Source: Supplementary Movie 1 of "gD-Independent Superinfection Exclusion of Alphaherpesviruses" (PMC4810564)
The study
The authors use fluorescent recombinants of herpes simplex virus 1 and pseudorabies virus (PRV) to test whether and when a cell infected by one virus can still be infected by a second, and look at the timing of virus arrival during axon-to-cell spread.

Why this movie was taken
It belongs to the axon-to-cell spread experiments. Rat superior cervical ganglion neurons are grown in a three-compartment ring; their cell bodies are infected with PRV 427, and porcine kidney (PK15) cells sit sparsely on the isolated axons in the far compartment, which is filmed. PRV 427 encodes mRFP fused to the capsid protein VP26 (red, labelled capsids) and YFP-CAAX driven by a CMV promoter (green, made by cells expressing the viral genome). Single merged panel, phase contrast in grey, cropped from a larger tile; two cells lie at the centre. Live imaging, 60× objective, starting 5 h after neuron infection; the clock reads 5+3.600 to 5+9.933 h. The legend says one frame every 5 min, which fits the clock; the printed label says 10 min. Scale bar 10 µm.

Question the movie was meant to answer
When and where do labelled capsids appear in cells contacting infected axons, and how does this relate in time to any YFP signal?

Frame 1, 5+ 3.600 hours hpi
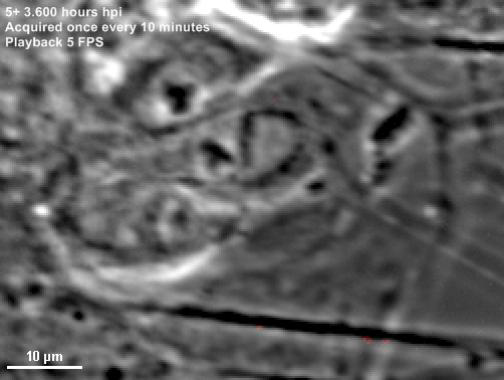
Axons deliver herpesvirus here from distant neurons to epithelial cells. The neuronal cell bodies, sealed in another compartment, were given PRV 427, so any virus reaching these PK15 cells should come down the axons. From other work, progeny particles assembled in the cell body enter axons on kinesin motors (KIF1A, with viral Us9 and gE/gI), move at one to several micrometres per second (PMC7010296), and exit along the shaft or at endings. In the recipient cell, the envelope fuses, dynein carries the capsid to a nuclear pore, and the genome is released into the nucleus. mRFP-VP26 marks capsids made upstream, and later also those the cell builds itself. YFP-CAAX appears only once a cell expresses the viral genome, and its lipid anchor places it on membranes. The lag between the two signals should therefore bracket entry and early expression.

About 8.6 h after neuron infection, the first virus may already have arrived. A few faint mRFP puncta lie beside a long phase-dark process, probably an axon bundle, and one very faint spot lies near the rounded, probably nuclear, profile of a central cell. That spot is close to noise, and could be on an axon crossing the cell rather than inside it. No cell shows YFP, so viral expression is not yet detectable.

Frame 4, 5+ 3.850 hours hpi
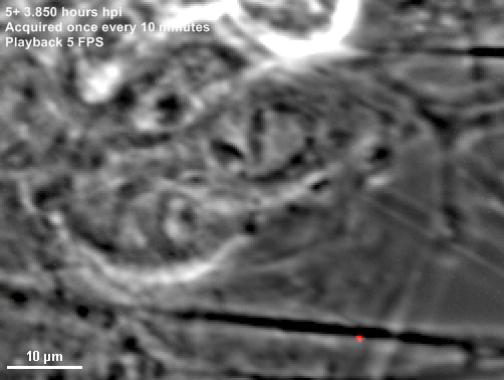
Axons are now carrying capsids through this region, but neither central cell yet shows a lasting sign of having received one. A compact, much brighter mRFP-VP26 punctum lies against the long dark process, while the fainter puncta seen there 15 minutes ago are gone. Particles moving at about a micrometre per second would cross this field in a minute or two, so each five-minute sample probably catches different virions. The new spot is probably a particle paused on, or moving slowly along, an axon beside the process. Its brightness could mean better focus or several capsids together, and one time point cannot show direction or exit.

The faint spot near the central cell's nucleus did not persist, so the earlier suggestion of arrival there is weakened: it was noise or a passing particle. Still no cell shows YFP, so there is no detectable viral expression. The cells' phase-dark bodies and margins keep reshaping, consistent with active, living cells.

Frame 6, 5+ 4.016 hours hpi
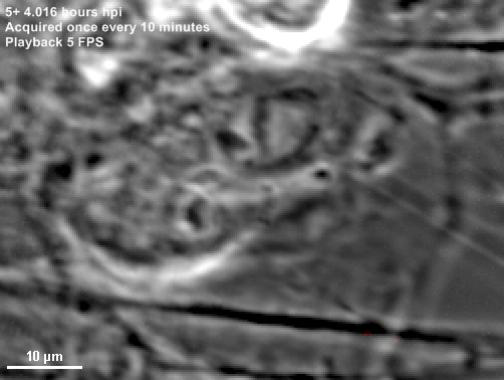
The axons are still delivering capsids only intermittently, and neither central cell has visibly received one. The bright mRFP-VP26 punctum beside the long dark process was gone five minutes later, so any pause there was brief: the particle probably moved on along its axon, although loss of focus could also explain it. After another five minutes, two very faint puncta lie along the same stretch, near where thinner processes cross. They are close to noise, but their position fits fresh virions using the same axon or bundle. This could also be a favoured stopping place; repeated signal here would support that, but would not by itself show exit into a cell.

No cell shows YFP, so none has detectable viral expression. In the neighbour above and beside the central pair, a dark, vacuole-like body and a bright margin fade within ten minutes, probably through ordinary membrane and organelle movement or focus drift, since no capsid signal accompanies the change.

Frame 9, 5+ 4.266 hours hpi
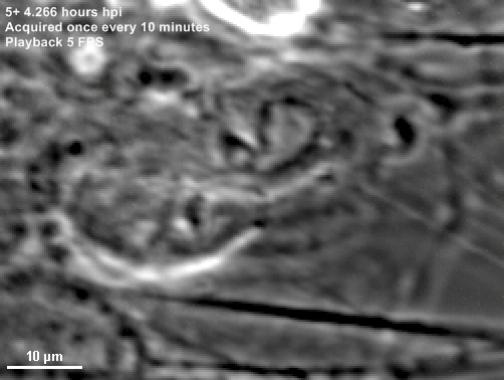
The axons still leave no lasting viral cargo in either central cell. The weak mRFP-VP26 signal beside the long dark process dwindled to a trace slightly farther along within five minutes, then was undetectable for the next ten. That weakens the idea of a favoured stopping place and fits particles passing through, although signals this close to noise cannot be followed as individual virions. One very faint spot appeared over the granular cytoplasm beside the upper cell's nucleus, toward the neighbour, and was gone five minutes later. It could be a virion on a crossing axon, a capsid briefly in focus, or noise, so I would not call it entry. No cell shows YFP, so viral expression remains undetectable.

The cells meanwhile keep moving their organelles: a pair of dark bodies, probably lysosomes or lipid droplets, appears in the neighbouring cytoplasm and stays, and a mottled, vacuole-like body beside the upper cell's nucleus becomes a single dark body. With no capsid signal alongside, this is probably ordinary trafficking rather than a response to infection.

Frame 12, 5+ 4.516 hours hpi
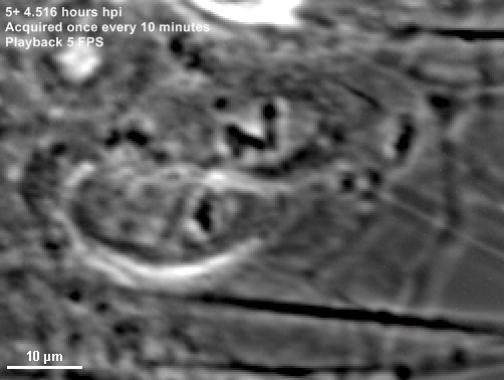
The axons keep passing capsids by these cells, and still neither central cell retains one. Five minutes into the interval, a very faint mRFP-VP26 punctum lay on the long dark process, with perhaps another farther along it. Both were undetectable in the next two samples, which fits virions in transit better than delivery, though the signal is near noise. No cell shows YFP, so there is still no sign of viral expression about 9.5 h after neuron infection.

The cells' organelles move more than before. The paired dark bodies in the neighbouring cytoplasm spread into a row toward the upper cell's angular dark structure, then appear as separate groups around a smooth area, possibly a nucleus. A small cluster also appears where the two central cells taper together. These bodies are probably lysosomes or lipid droplets carried along microtubules, although focus changes may contribute. Without capsid signal beside them, they are not evidence of infection.

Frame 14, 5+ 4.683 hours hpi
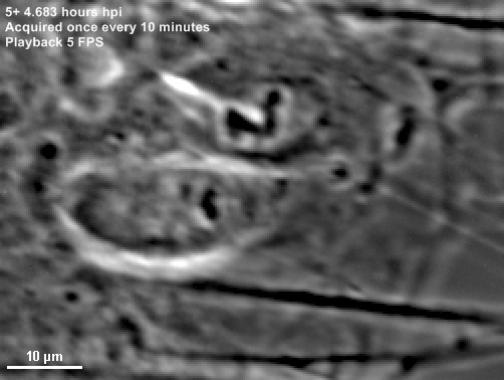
Neither central cell has yet acquired detectable virus: no mRFP-VP26 punctum stands out in or beside them, and no cell shows YFP. Delivery therefore still looks sparse, although a virion crossing between samples would be missed.

The host cells are remodelling instead. Within five minutes, a phase-bright, tapered ridge forms between the upper cell and its neighbour, then persists and narrows. Phase contrast brightens at steep, thick edges, so the upper cell is probably pulling in or folding its margin there by actomyosin contraction or ruffling; a focus change could add to it. The granules in the adjacent cytoplasm shrink to a trace over ten minutes, while a compact dark body appears at the lower cell's far end, probably through organelle transport or fusion.

The angular dark structure in the upper cell and the dark body in the lower oval largely hold their places as granules move, so they are probably nucleoli.

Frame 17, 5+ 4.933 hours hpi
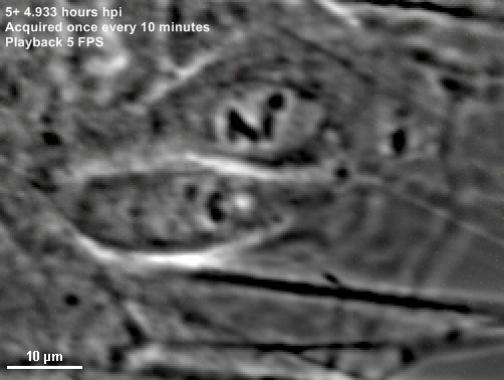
The axons are still passing capsids by these cells without visibly leaving one. Ten minutes into the interval, a single mRFP-VP26 punctum lay on the long dark process, well away from both nuclei, and it was undetectable five minutes later. That again fits a virion moving along an axon, though loss of focus could also hide it. No cell shows localised YFP, so viral expression remains undetectable almost 10 h after neuron infection.

The upper cell's bright ridge thinned within five minutes and was gone by ten, while its nucleoli kept their shape. Because the ridge reached over the nucleus, it was probably a transient fold of the cell's upper surface rather than the retracting margin I suggested. In the lower cell, a phase-bright body appears beside the probable nucleolus, first on one side, then farther around it. It is probably a vesicle or vacuole moving above or below the nucleus, and it carries no capsid signal.

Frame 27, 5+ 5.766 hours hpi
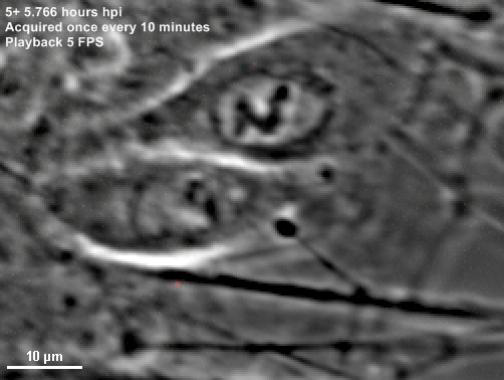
The axons have probably made a new contact with the lower cell. A small dark body on a thin side branch merges with the long dark process within five minutes, leaving a knot, and the branch then runs from this knot toward the lower cell's tapered end. About 35 minutes into the interval a dark bulb appears abruptly at its far end, beside a phase-bright body already there, and persists. Appearance between two samples suggests swelling or entry into focus more than slow outgrowth. It could be a growth cone, a swollen ending or a retraction bulb, though a cell fragment caught on an axon is possible. The bulb carries no detectable mRFP-VP26, so contact has not yet meant delivery.

Capsids still pass intermittently along the long process: one far from the cells, two fainter puncta below the lower cell, then a very bright one a few micrometres beyond the knot, and finally a faint one just outside the lower cell's border. The bright one lasts a single sample, fitting transit, and could be several virions together. None is convincingly inside a cell.

In the upper cell, separate nucleolar profiles appear joined by mid-interval, probably through rotation, refocusing or fusion. With no localised YFP in either cell almost 10.8 h after neuron infection, I would not attribute that to virus.

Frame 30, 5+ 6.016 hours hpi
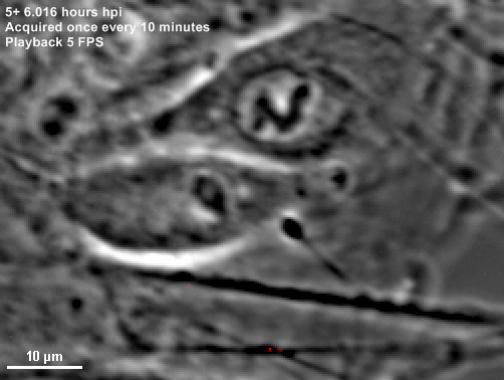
The axons are now carrying capsids along a second route: two distinct mRFP-VP26 puncta lie just over a micrometre apart on the thinner process below the main bundle, close to where it forks. They were absent five minutes earlier, so they are probably two virions travelling close together or briefly held at the branch or a swelling. One sample cannot give their direction. A fainter punctum lies on the long process near the lower cell. None is convincingly inside either central cell, and with no YFP there is still no detectable viral expression.

The bulb stays at the lower cell's tapered end without capsid signal, but its stalk now fades before reaching the knot. It may be thinning, detaching or leaving focus, so the earlier probable new contact is less secure.

In the lower cell, two nucleolar profiles now form a closed ring, probably through rotation or refocusing, while the upper cell's nucleoli keep their shape.

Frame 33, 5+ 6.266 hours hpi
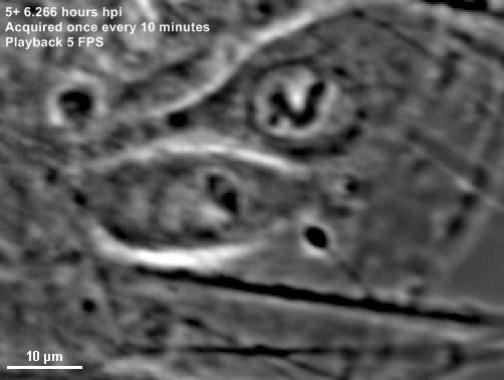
The side branch is probably retracting. Its bulb holds beside the lower cell's tapered end for ten minutes, then moves about 2 µm back toward the long process within five, beyond the general drift of the field. This favours a retraction bulb over an advancing growth cone, probably drawn in by axonal actomyosin or stalk tension. The stalk can again be traced to the long process, weakening my earlier suggestion of detachment. The bulb never showed mRFP-VP26, so this contact left no visible capsid.

The two virions on the thinner process were gone within five minutes and no punctum replaced them, fitting brief passage, though loss of focus is possible. With no YFP, neither central cell shows viral expression about 11.3 h after neuron infection.

In the neighbour, two dark bodies become one rounded body within ten minutes, through fusion or rotation into line. The lower cell's nucleolar ring partly opens, supporting rotation or refocusing over a lasting change.

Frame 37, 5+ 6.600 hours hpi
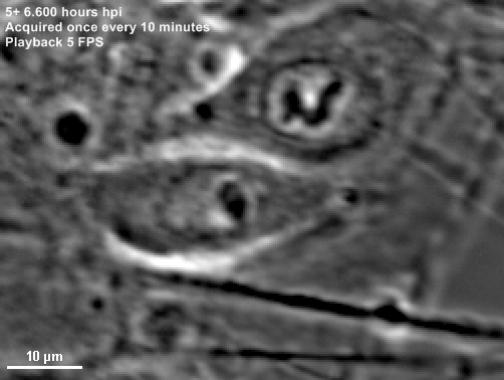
The upper cell has probably received its first capsid. About 11.35 h after neuron infection, an mRFP-VP26 punctum appears just inside the dark rim of its nuclear region and stays in nearly the same place for ten minutes, fading in the third sample and undetectable in the next. That persistence separates it from the passing virions. It fits an incoming capsid carried by dynein and held at a nuclear pore, though a particle paused on an axon above or below the cell is possible. Focus drift or bleaching could explain its loss, so this does not show uncoating. Without YFP, the viral genome is not detectably expressed. Meanwhile, another faint punctum lies briefly on the long process beside the lower cell.

The side branch has apparently finished retracting. Its stalk stays taut while the bulb creeps inward, then within five minutes both vanish and a large swelling sits at their base, about 12 µm away. This rapid collapse fits release of adhesion and recoil, supporting a retraction bulb.

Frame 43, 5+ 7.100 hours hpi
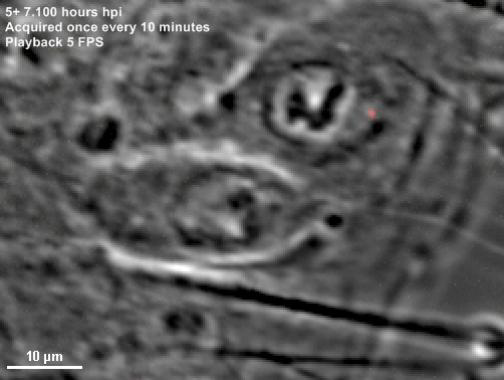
The upper cell now holds a more convincing capsid. The mRFP-VP26 punctum undetectable at the start returns within five minutes at the same edge of the nuclear region, fades, then reappears and is clearest at 12.1 h. Recurrence at one site over about 45 minutes argues against passing axonal virions and makes bleaching or capsid loss an unlikely reason for the earlier fading; focus fits better. A capsid docked at or near a nuclear pore is probable, though one held in an endosome or on an overlying axon is possible. The dark body that settles beside it could be an unrelated organelle. Neither cell shows YFP, so arrival precedes detectable expression. A faint spot over the lower cell lasts one sample and is near noise.

On the long process, the swelling left by the retracted branch travels about 13 µm away from the cells, at roughly 0.6 µm/min, then slows. That pace suits a retracting ending or growth cone sliding along the bundle, far slower than virion transport.

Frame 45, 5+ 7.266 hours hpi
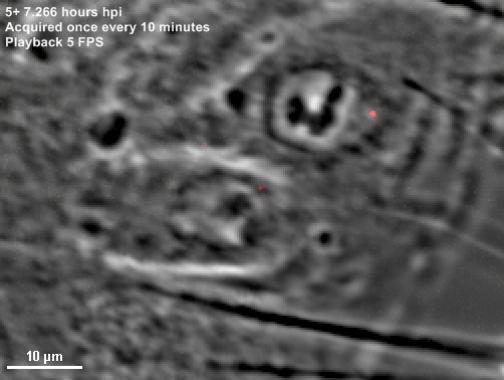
The upper cell keeps its probable capsid, now about 55 minutes after it was first seen. The mRFP-VP26 punctum stays at the same edge of the nuclear region in every sample and brightens slightly, while the nearby dark body fades, weakening the idea that they are associated. The main axon bundle slides sideways by about 2 µm, yet the punctum keeps its place relative to the nucleus, so attachment to the cell is more likely than to a moving axon. Docking at a nuclear pore remains probable but unproven.

In the lower cell, a faint punctum appears by the nuclear rim and a fainter one at the cell margin, both in the last sample only, so delivery there is only a possibility. Neither cell shows YFP about 12.3 h after neuron infection.

The lower cell's phase-bright tapered edge fades and its dark tip body shifts about 2 µm, probably as the margin flattens or retracts. The swelling on the long process has left view.

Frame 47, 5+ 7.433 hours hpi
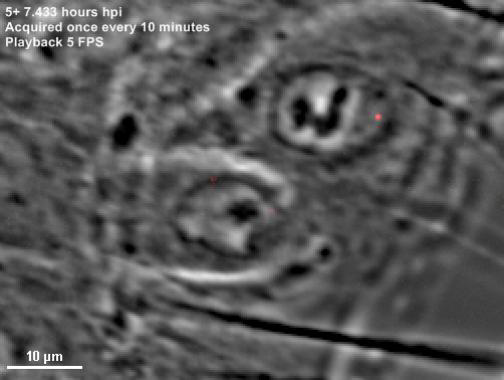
The lower cell has probably received capsids too. After five minutes an mRFP-VP26 punctum lies on its nuclear rim, and five minutes later it is dimmer but in the same place relative to the nucleolus, as expected for a capsid delivered to the nuclear envelope. The earlier margin spot lay about 4 µm outward, so dynein could have carried that particle inward, but two samples cannot prove they are the same. The punctum first seen elsewhere on the rim disappears, and another faint one later lies about 2 µm from its site, so whether that is one capsid or two is unclear. Axons crossing the cell remain an alternative.

The upper cell's punctum, now followed for about 65 minutes, stays fixed relative to its nucleoli and looks sharper, strengthening probable nuclear docking. A punctum appears on the long process for one sample, fitting transit. Neither cell shows YFP at about 12.4 h.

The lower cell's bright edge again reaches its tip body, so the earlier fading was not a lasting retraction.

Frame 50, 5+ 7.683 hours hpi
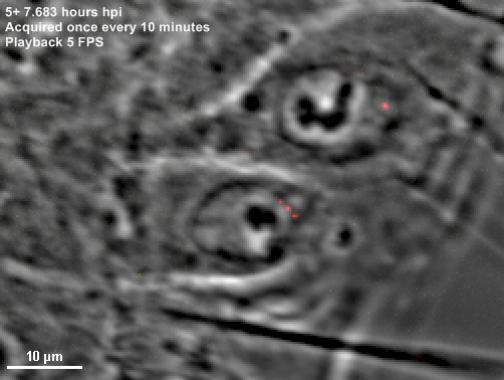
The lower cell is now probably gathering several capsids at its nucleus, which strengthens the case for delivery there. Within five minutes, the mRFP-VP26 punctum on the rim nearest the nucleolus brightens between two faint neighbours. By ten minutes there are three distinct puncta, about 1.4 µm apart, and the row persists and brightens while the nucleus shifts about 2 µm and carries it along. That fits capsids arriving by dynein and docking along the nuclear envelope, probably from virions released at the same axon contact, although virions held on an overlying axon could look similar. The faint punctum elsewhere on the rim is gone, so it was not visibly retained.

The upper cell keeps its probable capsid, about 80 minutes after it was first seen. After holding nearly still, it slides about 1.4 µm relative to the nucleoli along the same end of the nucleus, through nuclear rotation or movement along the envelope.

A YFP speck near the lower cell's margin is close to noise. With no membrane-wide signal, neither cell clearly expresses virus at 12.7 h, so these capsids are probably incoming rather than newly made.

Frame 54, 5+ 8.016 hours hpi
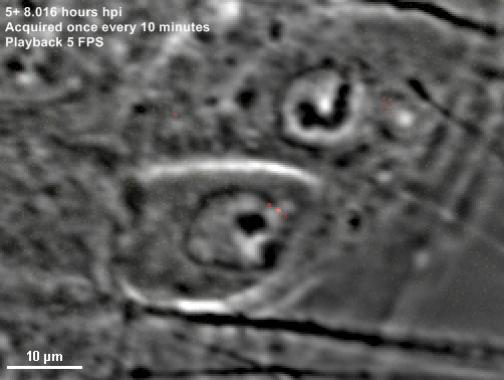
The lower cell keeps its capsids at the nucleus while its margin reorganises. All three mRFP-VP26 puncta hold their row for ten minutes. The outermost then fades and returns weakly, so focus explains its dimming better than loss. The row follows the nucleus as it shifts about 1.5 µm, supporting attachment at the nuclear envelope rather than to a crossing axon.

In the upper cell, the probable capsid dims within five minutes and stays barely detectable at the same end of the nucleus, about 100 minutes after it was first seen. Given its earlier recoveries, focus is likely; bleaching or capsid breakdown are alternatives. A faint spot in the neighbour appears only in the last sample. The axons still carry virus, with one punctum on the main bundle for a single sample.

The lower cell's near margin moves about 4 µm to meet the axon bundle, its folds merging, as both long edges become steeper and phase-brighter. Actomyosin-driven thickening or partial rounding is probable, but a link to infection is speculative. The YFP speck did not persist, and a trace of haze lies over the neighbour as much as the central pair, so viral expression remains undetectable at 13.0 h.

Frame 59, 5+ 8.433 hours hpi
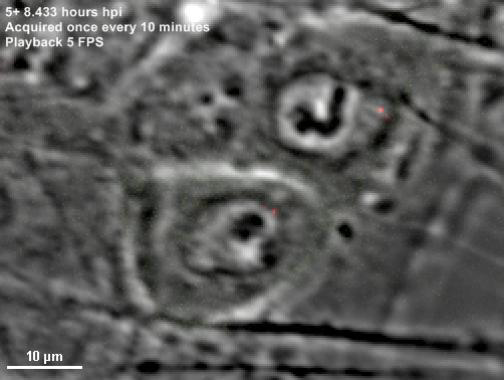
Both central cells are probably starting to express the viral genome. A very faint YFP haze at first covers the left-hand neighbour too, so it says little. By 13.4 h the neighbour has faded while the lower cell and the outer side of the upper cell stand out about equally, with the nuclear regions darker, as expected for membrane-anchored YFP-CAAX. It is still near noise, so continued brightening is needed. If real, expression follows the first visible capsid by about 70 minutes in the lower cell and two hours in the upper. Seventy minutes is quick for genome release, transcription, translation and fluorophore maturation, so earlier capsids may have gone unseen.

One of the lower cell's three mRFP-VP26 puncta stays clear at the nuclear rim, while one dims to a trace and the outermost is not recovered. Emptied capsids can remain docked, so fading could reflect focus, bleaching or breakdown. Another punctum elsewhere on the rim is brief.

The upper cell's probable capsid brightens again, supporting focus as the cause of its dimming, and now has a faint partner. The axons still carry virus: one bright punctum lies on the bundle. The lower cell's far margin becomes a steep, bright edge, suggesting further rounding.

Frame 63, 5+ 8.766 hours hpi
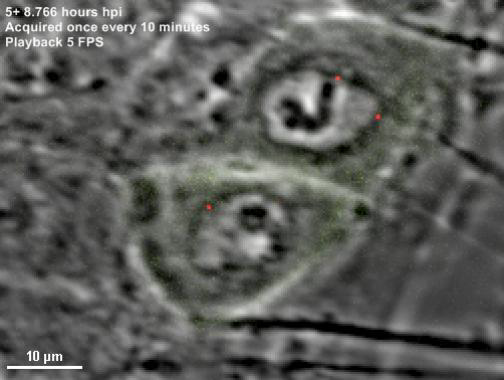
Both central cells are now more securely expressing the viral genome. Their YFP-CAAX haze dips slightly, then rises together over the last ten minutes, and by 13.8 h the outer side of the upper cell is at least as bright as the lower cell. The left-hand neighbour stays dark, arguing against a general background rise. Since both signals began within about ten minutes of each other, expression follows the first visible capsid by roughly 70 minutes in the lower cell and about two hours in the upper, although earlier capsids could have been missed. The order of visible arrival therefore does not set the order of expression.

Capsids are still gathering at both nuclei. The upper cell's faint mRFP-VP26 partner becomes its brightest punctum as the original fades, while another brightens steadily near the elongated nucleolus. Both sit on a now sharper nuclear outline, strengthening the case for docking. The lower cell's old row is nearly lost, and a punctum grows on the opposite rim, where a brief one lay earlier. New arrivals or focus could explain these exchanges; without mRFP filling either nucleus, newly made capsids are unlikely.

The upper cell's margin also becomes steeper, probably through thickening.

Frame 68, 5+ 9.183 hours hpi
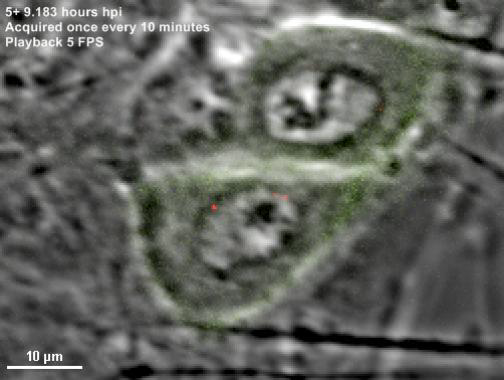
Both central cells are now convincingly expressing the viral genome. Their YFP-CAAX signal strengthens over the interval and fills the cytoplasm up to their borders, while the nuclear regions stay darker and the left-hand neighbour remains dark. It is strongest at the margin near the lower cell's tapered end and along the outer side of the upper cell, where membrane is probably folded or thicker and lipid-anchored protein already collects.

Capsid signal does not rise with it. The upper cell's mRFP-VP26 punctum near the elongated nucleolus is lost within about 15 minutes, and its partner holds before fading at 14.2 h. The lower cell keeps its rim punctum, while signal returns near the old row, first as one clear punctum and then as a faint pair, so some earlier loss was probably focus. Without nuclear mRFP accumulation, these still look like incoming capsids, with expression preceding detectable new capsids.

The upper cell's outer margin draws in and sharpens, and the lower cell's tip body shifts about 7 µm alongside it. Contractile rounding is probable, and early viral cytoskeletal effects are possible.

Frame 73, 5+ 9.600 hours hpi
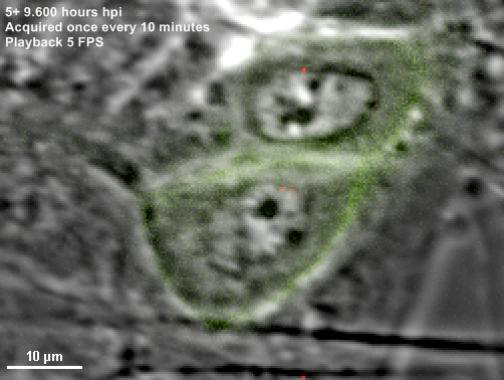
Both central cells are now making enough YFP-CAAX for it to gather at their surfaces: the signal strengthens and increasingly outlines the lower cell's margin and the border between the pair, as expected when lipid-anchored protein reaches the plasma membrane. Steep, folded edges probably add brightness. A small dark body just outside the upper cell also carries YFP, perhaps a membrane extension of that cell.

The axons still carry virus, with single mRFP-VP26 puncta on the lowest process in separate samples. In the upper cell, a new punctum appears faintly on the nuclear rim at 14.4 h, then brightens and holds for ten minutes. It could be another capsid arriving after expression began, or an older one returning to focus. The lower cell's isolated punctum fades by 14.5 h, while its pair sharpens, then dims. With no nuclear mRFP accumulation, new capsid assembly remains undetected.

The lower cell's nucleoli become rounder and darker at the end; refocusing is as likely as viral remodelling.

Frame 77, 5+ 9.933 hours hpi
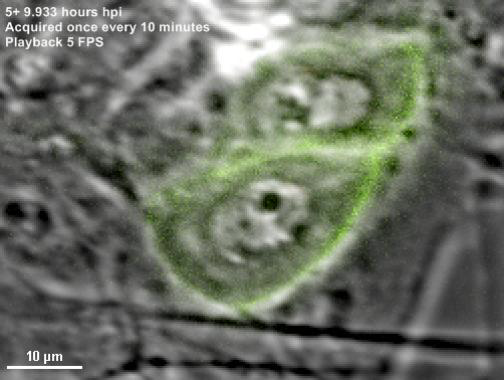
Both central cells keep making YFP-CAAX and delivering it to their membranes. By 14.9 h the signal forms a nearly continuous outline, brightest along their outer margins and shared border, while the left-hand neighbour remains dark. This strengthens the case for active viral expression in this pair alone.

Capsid signal does not rise in parallel. The upper cell's mRFP-VP26 punctum holds on the nuclear rim for fifteen more minutes, then is barely detectable. The lower cell's pair dims, returns at the same site, then dims again. As the upper nucleus's outline blurs too, focus is a likely cause. A punctum near the lowest process stays almost in place for five minutes, fitting a paused axonal virion.

Across the movie, both cells show probable incoming capsids at their nuclei roughly one to two hours before YFP. With no nuclear mRFP accumulation by the end, assembly of new capsids remains undetected: VP26 (UL35) is a late product in other work (PMC2335119), so that is expected this early.

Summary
Axons carried virions from infected neuronal cell bodies to PK15 cells. From other work, kinesin moves them outward, and after fusion dynein brings capsids to nuclear pores. From 8.6 h after neuron infection, mRFP-VP26 puncta appeared mostly for single samples along axon bundles, fitting transit. The upper cell probably acquired a capsid at about 11.35 h. It faded and recurred at one site, was steadily visible from about 12.0 h, and lay within about 2 µm of the same end of the nucleus until 13.5 h, so docking there is probable. The lower cell gained puncta at its nuclear rim from about 12.3 h, with three in a row by 12.7 h. This row followed the nucleus, so docking is well supported there too. YFP-CAAX became detectable, near noise, at about 13.4 h in both cells, rose in parallel, and outlined their surface membranes by 14.9 h. The left-hand neighbour stayed dark. Nuclear mRFP never accumulated, so new capsid assembly was not detected.

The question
The movie answers this partly. Labelled capsids probably appear inside the contacted cells before YFP: at the upper nucleus by about 11.35 h and at the lower nuclear rim by about 12.3 h. YFP follows by roughly 2 h and 70 minutes respectively. The order is clear for visible signals, but the lags are estimates. Unseen earlier capsids could lengthen them, and VP26 does not show which capsid released an expressed genome. Without depth information, axons above or below the cells remain possible. Clock 5+8.016 shows capsids without cell-specific YFP; 5+8.433 to 5+8.766 shows onset; 5+9.183 to 5+9.933 confirms expression.

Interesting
The two cells began to express within about ten minutes of each other, although their first visible capsids came about 55 minutes apart. The lower cell held three capsids about 1.4 µm apart at one part of its rim, so several genomes arriving together may speed detectable expression, or the upper cell's first capsid may not have released its genome. Confidence is moderate for the timing and clustering and low for the cause. Fast confocal stacks with labelled axons, nuclear pores and viral genomes, in many cells, would test it.

The lower cell's margins steepened by 13.0 h, before visible YFP, and both cells had compact outlines by the end. Viral proteins could contribute, since PRV US3 breaks down actin stress fibres in other work (PMC7694389), but uninfected cells also reshape. The change is fairly sure, a viral cause uncertain. Compare mock and US3-null infections, and cells with myosin inhibited.

Nucleolar profiles changed late: the lower cell's became round, and the upper cell's horseshoe broke into irregular material. The smooth area beside it was present from the start, so it is not evidence of a viral replication compartment. Nucleolar disruption is possible, but focus or rotation is equally plausible. Confidence is low. Image labelled fibrillarin and a viral DNA-binding protein in stacks, with and without a viral polymerase inhibitor.

